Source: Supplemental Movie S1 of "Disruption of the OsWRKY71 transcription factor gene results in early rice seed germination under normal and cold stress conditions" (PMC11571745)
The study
The authors compare wildtype rice (Oryza sativa ssp. japonica cv. Nipponbare) with two independent lines carrying dSpm transposon insertions in the transcription factor gene OsWRKY71, and ask what this gene does in seed germination and in responses to the hormones gibberellin and abscisic acid.

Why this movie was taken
It accompanies the germination assays on whole seeds. Three seeds lie side by side, left to right: wildtype, oswrky71-1 (insertion in the 5'UTR) and oswrky71-2 (insertion in the second exon). Colour time-lapse with an 18 MP microscope camera; no fluorescent marker is described. One image every 2 min for 72 h; the file has only about 295 frames, so the real interval between its frames is uncertain. No clock or scale bar is visible in the frames supplied. In the paper's counts, a seed is scored as germinated when its radicle or coleoptile reaches about 2 mm. Medium and temperature are not stated for this movie.

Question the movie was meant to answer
Does germination and early growth differ in timing or appearance between the three genotypes, and if so how?

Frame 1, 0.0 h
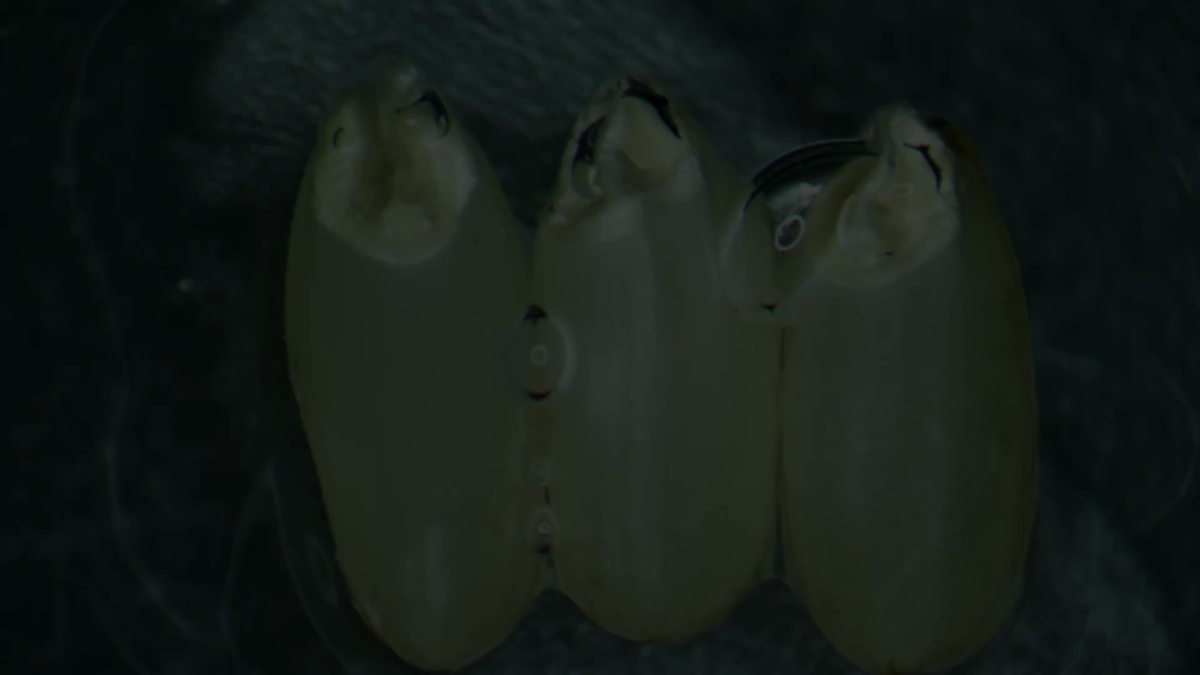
Three dehulled rice grains, wildtype, oswrky71-1 and oswrky71-2, are each a living embryo attached to a large starchy endosperm. The endosperm fills the smooth, translucent body of each grain, while the embryo occupies the opaque, pale, partly hollowed patch at the upper end. Inside the embryo, the coleoptile sheathes the shoot and the coleorhiza covers the radicle. The scutellum lies between this axis and the endosperm and absorbs its sugars.

In cereals generally, water uptake restarts metabolism, and the embryo makes gibberellin, which prompts the scutellum and aleurone to release α-amylase and other hydrolases that digest the reserves. Abscisic acid opposes this. In earlier aleurone work, OsWRKY71 repressed gibberellin-induced amylase expression, so losing it might release a brake on germination; the two independent insertions test whether any difference follows the gene.

None of the grains has germinated: no coleoptile or radicle projects clearly from any embryo. Trapped bubbles show that the surfaces are wet, so imbibition has probably begun, but its extent cannot be judged. The rounded pale tissue in the oswrky71-2 embryo may be part of the axis, not necessarily growth. The embryos face different ways and air pockets partly hide the oswrky71-1 embryo, so, with one grain per genotype, small timing differences will need caution.

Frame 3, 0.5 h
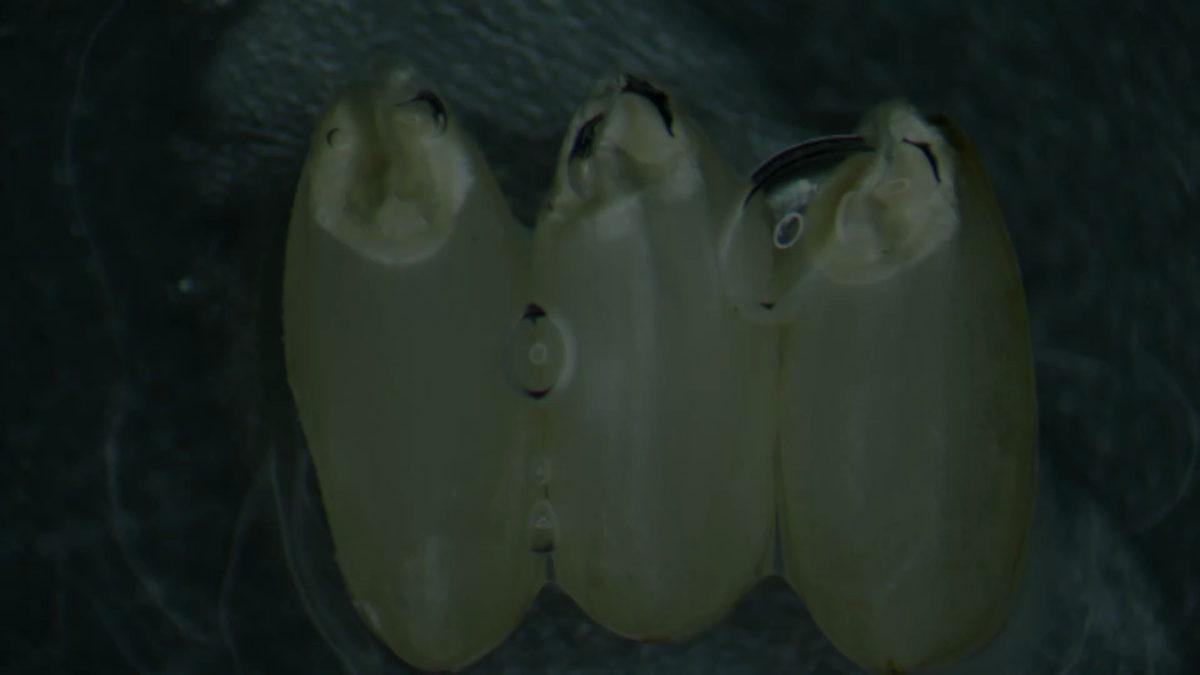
None of the three embryos has visibly changed over this half hour. Neither coleoptile nor radicle has emerged, the pale tissue in the oswrky71-2 embryo has kept its shape, and the endosperms have the same outlines, so there is no measurable swelling. The whole scene is brighter, background included, so this is exposure or a fade-in rather than endosperm clearing or turning opaque.

This stillness is expected, because early germination is mostly invisible from outside. In rice and other cereals, rehydrating embryo cells first resume respiration, repair membranes and DNA, and translate mRNAs stored in the dry seed; the axis elongates only later, once its cells take up water and their walls loosen. These embryos are probably in that preparatory phase. Any effect of losing OsWRKY71 on gibberellin or abscisic acid responses could already be developing, but the genotypes show no difference in progress yet.

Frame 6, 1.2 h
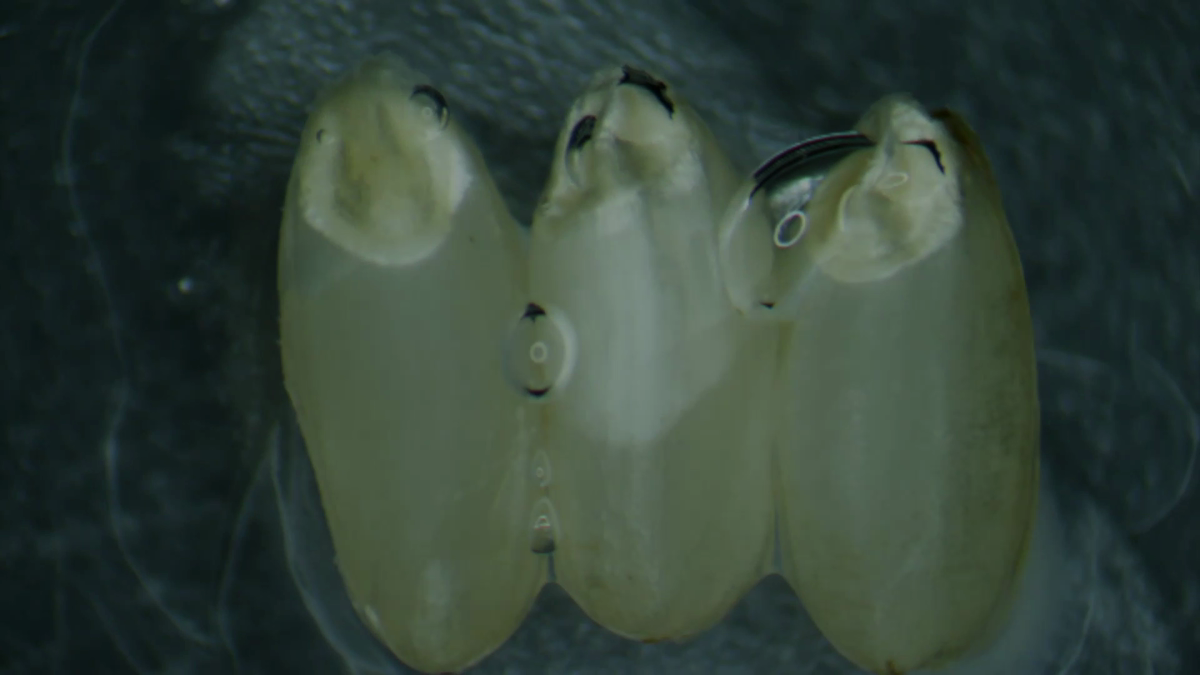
The grains are now visibly taking up water. The wildtype outline has widened slightly and lengthened at the embryo end, and its embryo hollow looks shallower, as expected if dry tissue is rehydrating; the mutants' embryo ends have risen a little too. This supports the earlier inference that imbibition had begun.

The clearest change is in the oswrky71-1 endosperm, whose embryo-side half turns milky, with an oblique lower edge that is faint at first, distinct by 1.0 h and brighter by 1.2 h. Wildtype begins to change as well: a faint oblique edge forms on one flank just below its embryo from about 0.7 h and is sharp by 1.2 h. The whole scene is still brightening, but these contrasts lie within single grains and are real. Rice kernels are known to fissure when they wet unevenly, and a crack plane scattering light could give such sharp edges; a wetting front entering near the embryo is another possibility.

Starch digestion is unlikely this early, since gibberellin-induced amylase usually takes many hours to act. The oswrky71-2 endosperm stays evenly translucent while wildtype already shows an edge, so the change cannot be credited to losing OsWRKY71. No grain has germinated.

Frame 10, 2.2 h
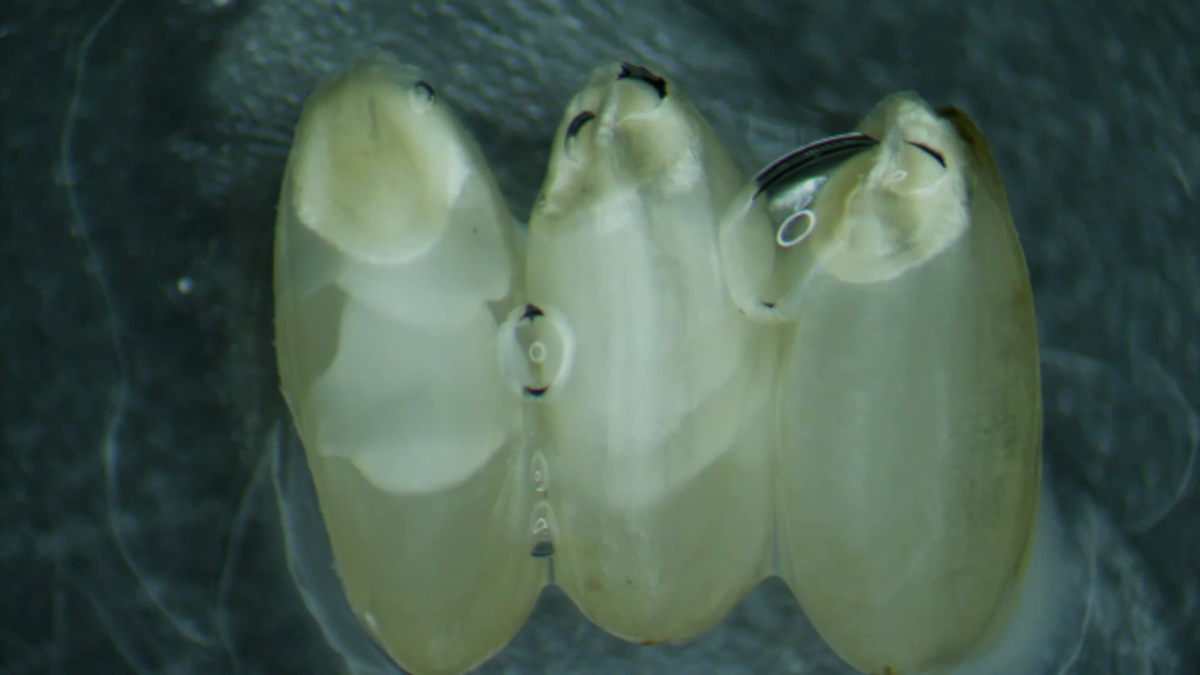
The wildtype endosperm is now probably cracking internally as it takes up water. Until 1.5 h it held only the faint oblique edge on one flank. By 1.7 h it has a sharp-edged milky zone below the embryo and a separate lens-shaped patch near mid-grain; a broad milky area then fills most of the gap by 2.0 h and brightens by 2.2 h. A single wetting front from the embryo should not skip tissue in this way, so fissures now look more likely. In rice kernels, wetted outer layers swell against a drier core and pull it apart, and the crack faces scatter light. The oswrky71-1 endosperm adds a fainter, sharp-edged zone beyond its first, while oswrky71-2 stays clear.

Since wildtype does this too, the milkiness does not require loss of OsWRKY71. Fissures could speed water entry, but the frames do not test that.

The wildtype embryo continues to plump, its hollow filling and smoothing, while the mutant embryos change little. No coleoptile or radicle has emerged.

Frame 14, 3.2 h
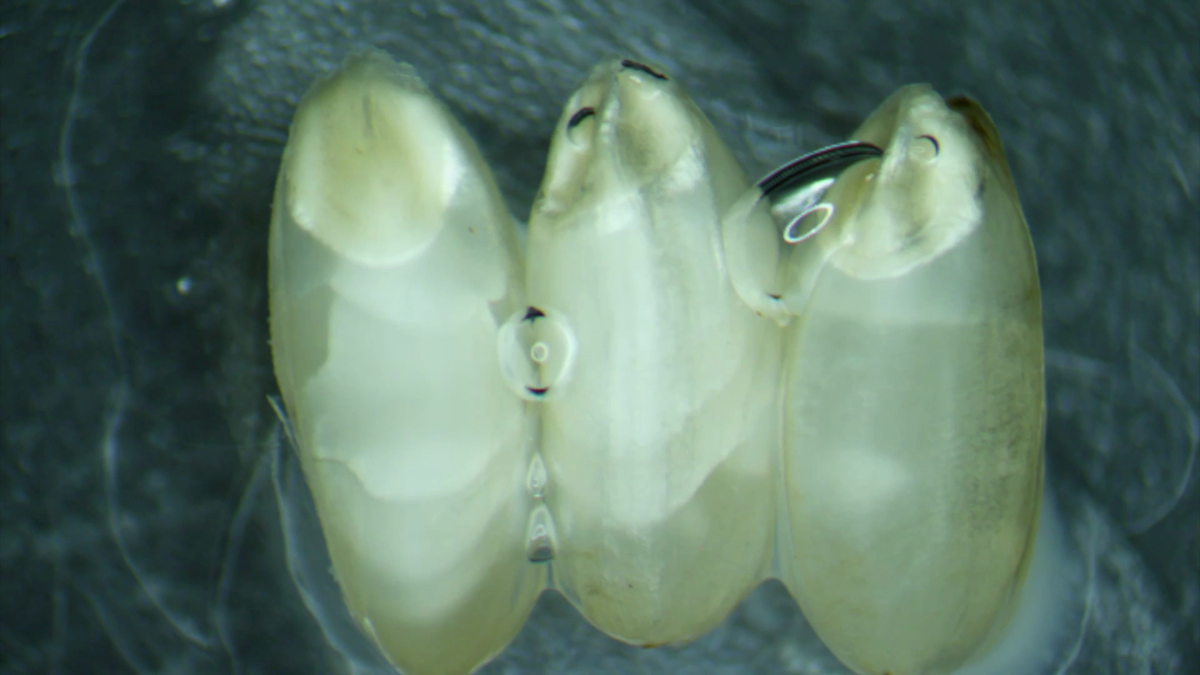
All three endosperms now show milky zones, so this response to wetting is shared across genotypes. The oswrky71-2 endosperm, clear until 2.4 h, has by 2.7 h a straight transverse boundary below the embryo and a separate pale patch farther down. Wildtype adds a new zone toward its distal end by 2.9 h. These zones arise between consecutive frames and then largely hold their edges, while a diffusing water front should creep. That strengthens the case for fissures, with swelling stress probably building until the brittle, starch-packed tissue gives way in steps. The later onset in oswrky71-2 could reflect grain shape, existing flaws or wetting as easily as genotype.

The embryos keep hydrating. The oswrky71-2 embryo has risen and broadened, its folded surface filling out, and wildtype is slightly plumper; oswrky71-1 changes least. Because the dry endosperm is swelling and breaking too, this looks like passive water uptake, not axis growth. No coleoptile or radicle has emerged.

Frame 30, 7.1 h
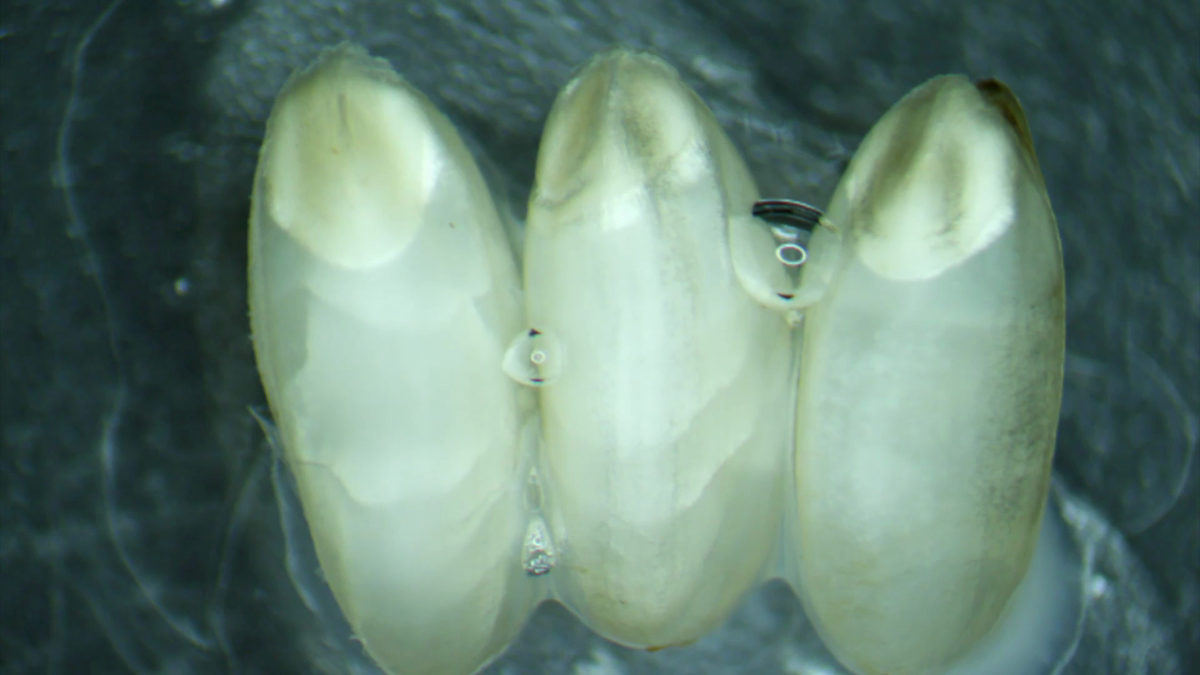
All three grains are still imbibing, and water now seems to be reaching most of the endosperm. The grains have widened and pushed one another apart, the wildtype and oswrky71-2 flanks moving outward. The clear tissue toward the distal ends has turned milky gradually, softening the early zone edges, most of all in oswrky71-2. This smooth change differs from the sudden early zones. Water is probably spreading between and beyond the fissures, changing how the starch scatters light; digestion is not needed to explain it.

The oswrky71-2 embryo changes most, broadening and smoothing mainly between 3.2 and 5.1 h, then slowly. The air on both mutant embryos has cleared by 5.1 h, exposing their ridges and grooves better, so some of the apparent filling is improved view. The slowing fits the end of rapid uptake, which in seeds generally gives way to a plateau of metabolic preparation. No coleoptile or radicle has emerged, so the genotypes still cannot be ranked.

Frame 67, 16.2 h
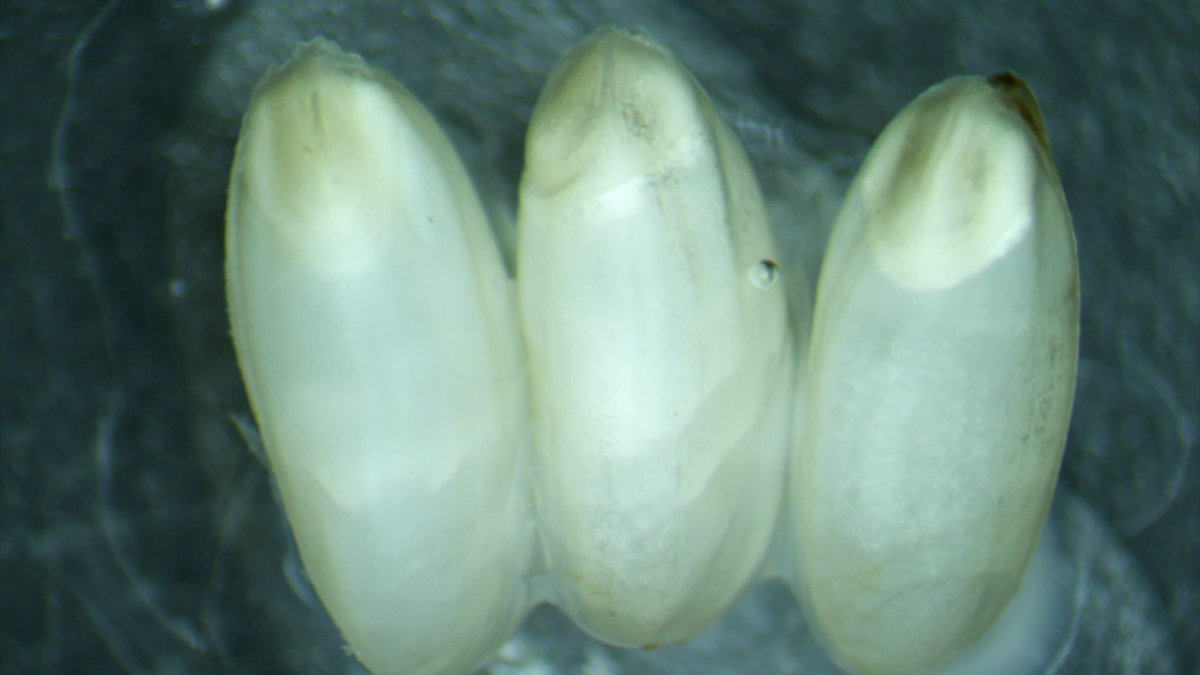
The grains are still hydrating, but slowly, and the wildtype endosperm is becoming more uniform from the embryo outward. Its arc-shaped zone edge just below the embryo fades by about 13 h, and the mid-grain edges soften by 16.2 h while a more distal edge persists. Water is probably filling the fissures and evening out the starch, which would reduce light scattering. The wildtype embryo's border with the endosperm also blurs; nearby surface marks stay sharp, so this is not defocus.

In rice, the scutellar epithelium is an early source of amylase, so softening beside it is possible, but hydration alone could explain the change. The oswrky71-2 embryo border and the oblique oswrky71-1 endosperm edge remain distinct, giving no sign of faster reserve breakdown in the mutants, although this is one grain each.

The oswrky71-1 embryo end rises and rounds out most, its surface folds smoothing, either by continued swelling or by early axis expansion. No coleoptile or radicle has clearly emerged from any grain.

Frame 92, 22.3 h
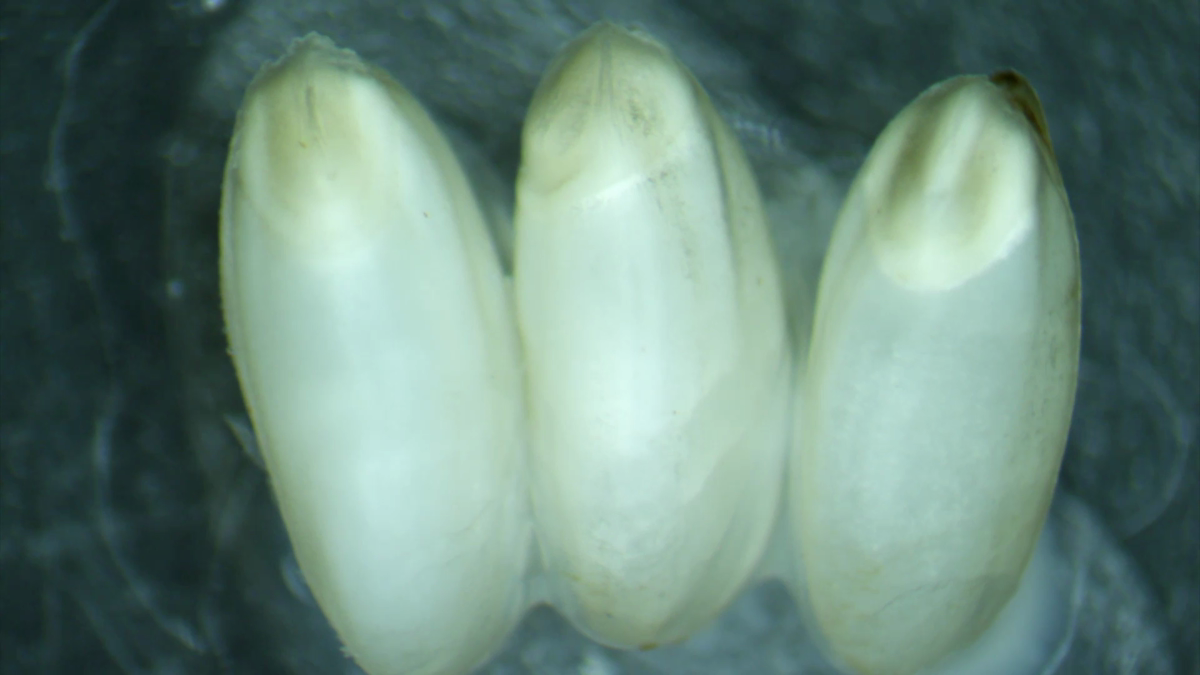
All three grains remain in slow hydration, and the wildtype endosperm has almost lost its internal zoning. Its persistent distal edge fades from 17 to 18 h and is essentially gone by about 19 h, extending the earlier evening-out to the far end. Water has probably filled the remaining fissures and equalised the starch around them. The oswrky71-2 endosperm also becomes less grainy, whereas the oblique oswrky71-1 boundary softens but survives. Because the mutants differ from each other, this gives no consistent OsWRKY71 effect, and it does not show starch digestion.

The wildtype and oswrky71-1 grains expand very slightly at their flanks and embryo ends. In the oswrky71-2 embryo, the lower part of the groove beside the central ridge becomes paler and rounder, possibly because the axis beneath is beginning to swell, though tissue hydration could do the same. No coleoptile or radicle has broken through, so visible germination has not begun in any genotype.

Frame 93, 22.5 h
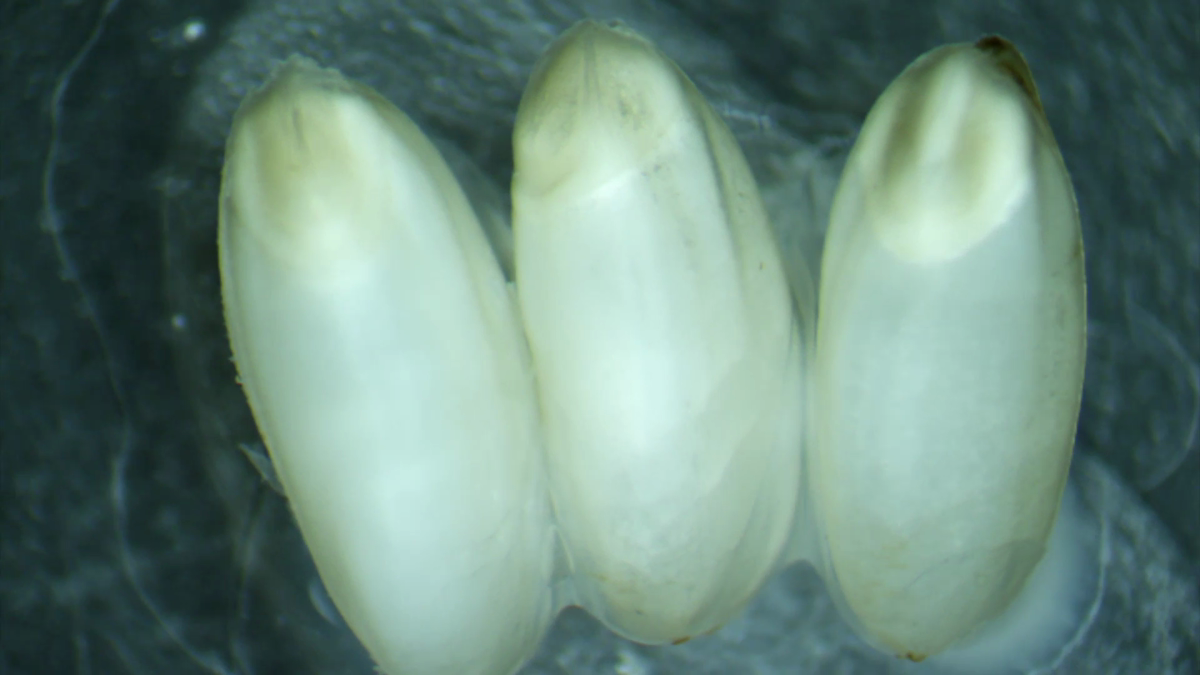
The three seeds show no visible developmental change over this short interval. Wildtype shifts down and oswrky71-2 shifts up, but marks in the surrounding medium turn with them, so the whole preparation was rotated slightly and the grains did not elongate or push each other apart.

Relative to each grain, the embryos keep their form. The central ridge, flanking grooves and curved lower border of the oswrky71-2 embryo are unchanged, the folded tip of oswrky71-1 stays closed, and the wildtype embryo hollow is no fuller. No coleoptile or radicle has emerged. The paler groove base in oswrky71-2 has not progressed further, so this neither supports nor weakens the idea of axis swelling beneath it.

The embryos are probably still in the slow plateau before axis elongation. Later growth should be judged against landmarks on each grain, since position in the field has been reset.

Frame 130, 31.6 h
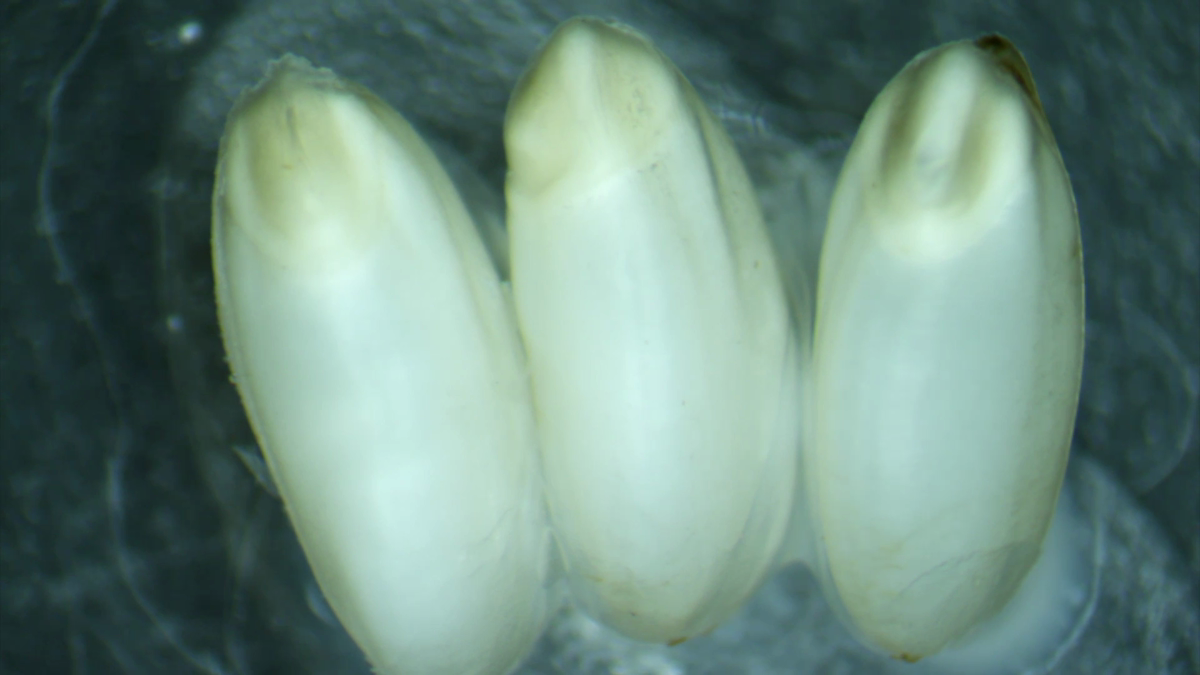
The two mutant embryos have begun to change shape locally, probably because their axes are starting to expand. In oswrky71-1, the dark midline and dusky flank of the embryo turn pale abruptly between 24.0 and 24.2 h, and a white ridge then broadens along the midline. Swelling tissue may have come up against the covering and displaced a film of water or gas, although simple refilling of a space would look similar. The flank next to the endosperm also bulges outward, with a notch below it that is clear by about 27 h and deepens only slightly afterward. In oswrky71-2, the lower end of the central ridge rises into a small pale knob, distinct from about 28.7 h, and the ridge tip rises by about 1% of grain length. In rice, the coleoptile points toward the endosperm side of the embryo, so it may be pushing up the covering tissue in both grains as its cells take up water and their walls loosen.

The wildtype embryo changes less: its curved lower border stands out more, but no knob forms. A mutant lead is therefore possible, though the embryos face differently and each genotype has one grain. Nothing has clearly broken through.

The oblique oswrky71-1 endosperm boundary fades by about 27 h, as zoning did earlier in wildtype, probably through continued hydration.

